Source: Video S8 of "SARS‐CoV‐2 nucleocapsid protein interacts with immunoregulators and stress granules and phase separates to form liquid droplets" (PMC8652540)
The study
The authors look for human proteins that bind NCAP in A549 lung cancer cells, and test how NCAP behaves in stressed cells and as a purified protein mixed with RNA.

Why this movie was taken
G3BP1, a human stress granule protein already known from other work to phase separate with RNA, is the comparison protein for NCAP. There are no cells here. RFP-tagged G3BP1 purified from bacteria (50 µM in the methods) is mixed with total RNA (0.05 µg/µL) from arsenite-treated A549 cells and placed as a drop on a glass-bottom dish. Single grey panel, phase contrast; RFP fluorescence is not shown. The methods give one image every 0.5 s for 5 or 20 min for droplet movies, but the interval and length of this file are not stated. No clock or scale bar.

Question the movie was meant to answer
How do the droplets in the RFP-G3BP1 and RNA mixture behave over time?

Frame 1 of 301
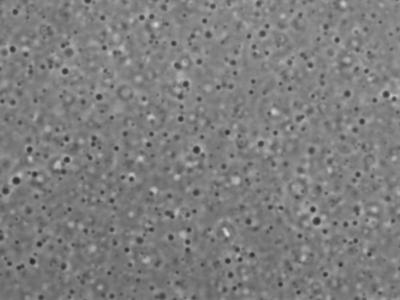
RFP-G3BP1 has already separated from solution, and the mixture is a fine emulsion: hundreds of small, round, protein-dense droplets, most of similar size and only a few clearly larger. How long ago it was mixed is not stated. Phase contrast shows the droplets by their higher refractive index, so they appear without the RFP signal; the pale spots and rings are probably droplets above or below focus, meaning many are still suspended.

There are only two main ingredients, purified G3BP1 and total RNA from arsenite-stressed A549 cells. In cells, G3BP1 is known to dimerise through its NTF2-like domain (PMC10824102) and to bind RNA through its RRM and RGG regions. Long RNAs, exposed when stress halts translation, are thought to crosslink many dimers into a network that condenses as the stress granule core. Here no partner proteins were added, so whatever follows should reflect mainly protein–RNA and protein–protein contacts, plus diffusion, flow and gravity.

The movie tests whether these condensates act as liquids. Liquid droplets should fuse on contact and relax to spheres, leaving fewer, larger ones; gel-like ones would stick in clumps. Round outlines suggest surface tension, and several droplets sit in touching pairs or short chains, but one frame cannot tell fusion from sticking or chance overlap.

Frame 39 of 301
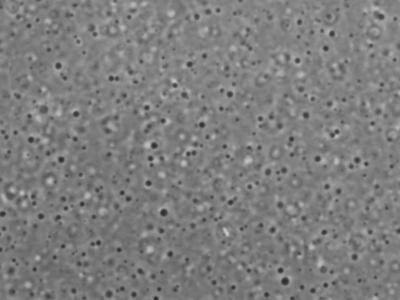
The RFP-G3BP1–RNA droplets are behaving as suspended liquid, and one pair on the left of the field gives the first evidence of coalescence. Two small neighbours travel side by side, become a single elongated body at about frame 31, look two-lobed again at 35–37, then appear as one round, somewhat larger droplet at 38–39. That sequence suggests a protein–RNA network whose contacts break and re-form, letting surface tension pull the merged body into a sphere; a stiff gel would probably have kept the dumbbell shape. One event seen in projection, with only a couple of round frames so far, is modest evidence, however.

The emulsion has coarsened little: hundreds of small droplets remain, and the largest can be followed without obvious growth. The drop is already flowing in two opposed streams. Sharp droplets drift together down and to the left, while many pale, defocused ones creep up and to the right at roughly half that speed. Moving the stage would carry every droplet the same way, so this is flow that reverses with depth. Within one stream neighbours travel together and few come into contact; between streams they pass at different depths. Encounters at the same depth therefore probably limit fusion.

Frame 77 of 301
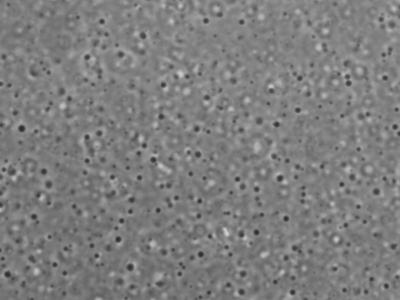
The G3BP1–RNA emulsion is being carried along faster than it coarsens, and I see no secure new fusion. The best candidate is a pair in the lower left: a larger and a smaller droplet draw together, share one outline from about frame 57 and look like a single round body near 63–69. That body then lengthens again by the end of the interval, so passing overlap is at least as likely as coalescence. Several other close pairs travel together without merging, so closeness alone does not cause fusion; many partners probably lie at different depths or are still separated by solvent.

The opposed streams continue, with sharp droplets moving down and left and pale ones up and right. Within the sharp stream some droplets travel roughly 15% farther than others, which suggests shear between neighbouring layers that can occasionally bring droplets together. The largest droplet followed throughout stays round and about the same size.

Droplets also change depth: one fades from a dark disc to a faint ring, while another sharpens into focus. Slow settling or vertical flow would explain this, so vanishing droplets need not have fused, and evidence for liquidity still rests on the single earlier fusion.

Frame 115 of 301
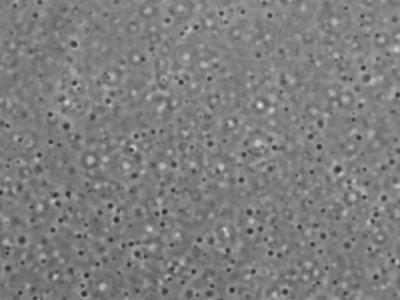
The G3BP1–RNA droplets remain a flowing, slowly coarsening suspension, and two small droplets being near each other is still not enough to make them fuse. Near the middle of the lower left, one larger droplet carries a smaller companion that shifts from above it to beside and slightly below it, yet the two stay separate and neither visibly grows. That freedom argues against a rigid bond; probably a film of solvent or a difference in depth still parts them, and Brownian motion and shear change their arrangement.

A nearby tight cluster is the best candidate for new contact. Two of its three discs close up at about frames 98–100 and are replaced by one larger, roughly round dark body, which stays single to the end of the interval while the third, smaller disc remains at its edge. Coalescence is a good possibility, because the lower disc does not reappear here, but a crowded cluster also makes overlap hard to exclude.

The largest droplet tracked earlier drifts out of the field at unchanged size. Since flow keeps replacing the droplets in view, counts here cannot measure coarsening.

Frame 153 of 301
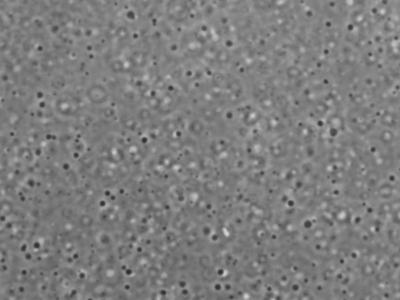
Two small G3BP1–RNA droplets coalesce just above and left of the centre of the field, which strengthens the case that the condensates are liquid. They travel side by side for about twenty frames while the line between them turns, close up at about frame 140, form one oval body at 141 and are a single round droplet from 142 on, soon darker than either parent. The long approach followed by rounding within two or three frames suggests that reaching true contact, probably by draining the solvent between them, is the slow step, and that protein–RNA contacts inside rearrange quickly enough for surface tension to act.

Elsewhere, apparent contact can be deceptive. A compact trio in the lower left stays three separate discs in nearly the same triangle while the flow carries it roughly a fifth of the field height. At the upper left, a dark droplet with a small companion at its edge appears elongated partway through, then resolves into two clearly separated droplets; they probably overlapped at different depths. The last interval's cluster also shows a small lobe at its edge again, which leaves that case uncertain.

A larger droplet on the right drifts on at similar size, so coarsening stays slow even though fusion does occur.

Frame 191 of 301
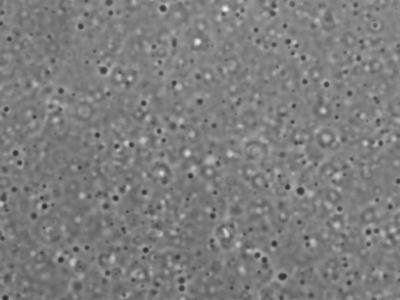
Two G3BP1–RNA droplets coalesce in the lower left, giving the clearest evidence so far that these condensates are liquid. They belong to the trio that had stayed separate through the last interval. With a fourth neighbour nearby they form a group of four, until two adjacent members are replaced by a single round, slightly larger droplet near their expected midpoint. The other two keep their places, and the product stays round to the end. Loss of one partner from focus would not readily explain the midpoint position.

The long side-by-side phase followed by quick rounding suggests that reaching contact, probably by draining the solvent film between surfaces, is slower than relaxation. Inside the merged droplet, G3BP1–RNA contacts must rearrange fast enough for surface tension to reshape it, though molecular exchange is not measured directly.

Fusion remains rare: a large droplet and its smaller neighbour on the right drift together without merging, and the largest droplets do not visibly grow.

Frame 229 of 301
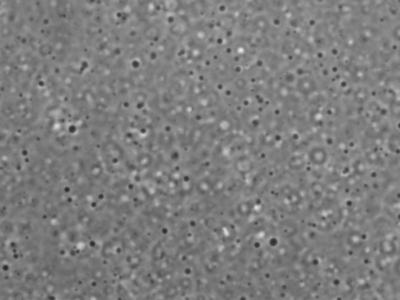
The G3BP1–RNA droplets continue to move in two opposed streams rather than one sheared layer. Sharp, dark droplets go down and left, many pale, defocused ones go up and right at about half that speed, and a few, such as a large ring right of centre, barely descend. Liquid near a solid wall would be slow but would not reverse, so the nearly still droplets probably lie close to the depth where the flow changes direction. Evaporation or warming could drive such a circulation, but that is a guess. Many meetings are therefore droplets crossing at different depths.

At the upper left, a small droplet draws up to a larger one and the two look like one elongated body for much of the interval, including its end. This is the best new candidate for fusion, but it has not rounded up, so overlap or sticking remains possible.

Elsewhere, proximity still does not ensure merging: the large droplet on the right keeps its companion separate as the smaller one swings around its side, and a short chain above centre remains distinct droplets. The product of the last fusion stays single and round until it reaches the edge of the field.

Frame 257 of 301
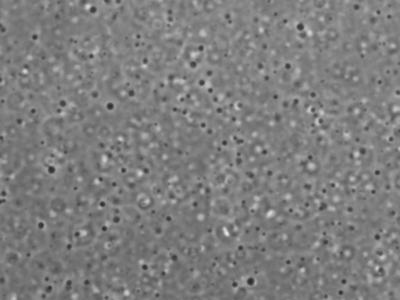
The candidate pair at the upper left does not coalesce: its two droplets come apart. At about frames 230–231 the smaller one separates from the larger, and a small droplet then travels below it, usually one to two droplet widths away, for the rest of the interval, while the larger stays round at the same size. After some fifteen frames of seeming contact they had neither bonded nor fused, so they probably overlapped at slightly different depths or were kept apart by a film of solvent. A body that looks elongated in projection is weak evidence for fusion.

Another pair, in the lower left, closes up in turn. Two similar dark droplets line up, overlap from about frame 244 and look like one nearly round body by 252–257. This could be coalescence, but the pair above shows that it must stay single for longer to count.

The layered flow still separates droplets. The large, ringed droplet right of centre creeps along while a small, sharp droplet appears to cross its outline and emerge on the other side, so the two probably lie at different depths. The large droplet and its companion at lower right keep almost the same gap, and a droplet followed on the left does not visibly grow.

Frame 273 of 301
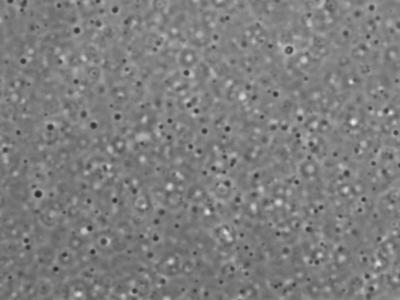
The G3BP1–RNA droplets give one good fusion and one clear false one. Just above and left of the centre, two small droplets that travelled side by side touch at about frame 267, form a dumbbell and then an oval at 268–269, and are one round droplet from about 270 to the end. As in the earlier fusions, rounding takes only two or three frames once the bodies join, as expected if surface tension reshapes a fluid network.

In the lower left, the pair that had looked like one nearly round body for about ten frames does the opposite: it becomes two-lobed at frame 261 and parts into two distinct droplets of their original kind. A merged liquid droplet would not split that way in so gentle a flow, so they were probably stacked in depth. A round outline therefore indicates fusion only if it persists.

Sharp droplets still drift down and left while pale ones creep up and right. The large ringed droplet right of centre stays almost still while a small, dark one passes along its flank without capture. A larger droplet at upper right briefly looks elongated, then gains a bright centre, so overlap or changing focus could explain it. The large droplet on the left stays round without growing.

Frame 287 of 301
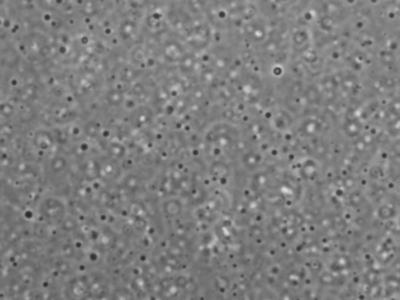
The G3BP1–RNA droplet formed just above and left of centre stays single and round through this interval, which supports true coalescence over passing overlap. Two further candidates appear. A small doublet just below the centre begins two-lobed, looks alternately rounder and longer, and is round again from about frame 282. The alternation could be a touching pair turning on end, and a few round frames are not yet enough to call it fused.

At the upper left, two or three droplets close into one lumpy body at about 274–279, which becomes a single round outline with a bright centre by 282–287. If this is fusion, the lumpy stage lasts several frames, longer than in the small pairs; the bright centre more probably reflects defocus than a hollow interior, so the event is uncertain.

Most close neighbours do not merge: two other pairs near the centre and a triangle of three keep their members distinct while the flow carries them. The counterflow continues, with pale droplets creeping up and right while sharp ones descend. The upper-right droplet's centre darkens and brightens again without growth, supporting focus change rather than fusion there. The large left droplet also keeps its size, so coarsening remains slow.

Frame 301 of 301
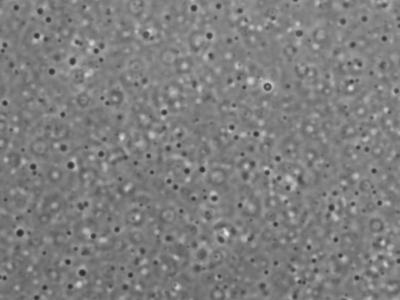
The fused droplet above and left of centre and the candidate just below the centre both remain single and round to the end, about thirty and twenty frames after rounding. The first is well supported as coalescence and the second probable, since a stacked pair seen earlier parted after about ten frames. At the upper left, the body with the bright centre returns to focus as one large, dark, round droplet, so it may also be a fusion product, and the changing centre fits a change of focus.

Neighbours near the centre still stay apart. One pair to the left keeps two members whose spacing widens slightly, and two somewhat larger droplets draw closer without touching.

Counterflow persists, with a pale, defocused body right of centre creeping upward while sharp droplets descend, about an eighth more slowly than at the start. The large left droplet and the bright-centred upper-right one end at unchanged size.

Over the movie, then, G3BP1 and RNA form a suspended, circulating emulsion whose droplets can fuse and round up like liquid, but rarely do. Coarsening is slow, probably limited by true contact and solvent-film drainage. Internal molecular exchange, and RNA's own contribution, would need photobleaching and an RNA-free control.

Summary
RFP-G3BP1 and total RNA form a dense emulsion of protein-rich droplets, already condensed by frame 1. From other work, G3BP1 is a dimer (PMC10824102) that separates with RNA (PMC8368218), probably through many weak contacts. The droplets stay mostly small and round. The drop circulates from the first interval on: sharp droplets drift down and left while many defocused ones move up and right at about half the speed. Four fusions are supported by a product that stays round: on the left (frames 31–38), just above and left of centre (140–142), in the lower left (168–170) and again above and left of centre (267–270). Once joined, each pair is round within a few frames. Possible fusions are in a lower-left cluster (98–101), just below centre (round from about 282) and at the upper left (274–301). Many apparent contacts are false: a pair at the upper left separates at 230–231, and a lower-left pair that looked like one body for about ten frames parts at 261. Large droplets that can be followed do not visibly grow. The interval is not stated, so times are frame numbers.

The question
The movie answers the question partly. The G3BP1–RNA droplets drift, change depth, pass one another and occasionally coalesce and round up, which is liquid-like behaviour. Frames 140–142, 168–170 and 267–270 show this best, because the two parents disappear together and one round droplet persists for about thirty frames or more. Apparent splittings are about as common as apparent mergers, so most encounters are passing overlaps rather than fusions. Sharp droplets in view fall by about a quarter, mostly in the first half, with almost unchanged sizes, but flow and changing focus keep replacing them, so this does not measure coarsening. The movie does not show molecular exchange inside droplets, the need for RNA, or relaxation times in seconds. It contains no NCAP, so any comparison needs the matching movie.

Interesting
1. Droplets meet far more often than they merge, yet some round within a few frames once joined. Many meetings are only overlaps in depth, but solvent-film drainage or a charged, RNA-rich surface might also delay fusion. I am fairly sure fusion is rare and unsure why. Pushing droplets together with optical tweezers, while varying salt and RNA-to-protein ratio, would separate these explanations.

2. Some larger droplets have a bright centre inside a dark rim, as at the upper right in frames 273–301 and at the upper left near 282–287. Changing focus is most likely, since the latter later appears evenly dark, but a hollow or RNA-rich core is possible. Confidence in internal structure is low. Confocal stacks of RFP and labelled RNA would test it.

3. Many droplets remain suspended in a circulating drop, whose flow slows by about an eighth over the movie. Counterflow is well supported throughout; evaporation or heating as its cause is a guess. Evaporation would also concentrate salt and protein, perhaps altering condensation. A sealed, temperature-controlled chamber with inert tracer beads would test this.

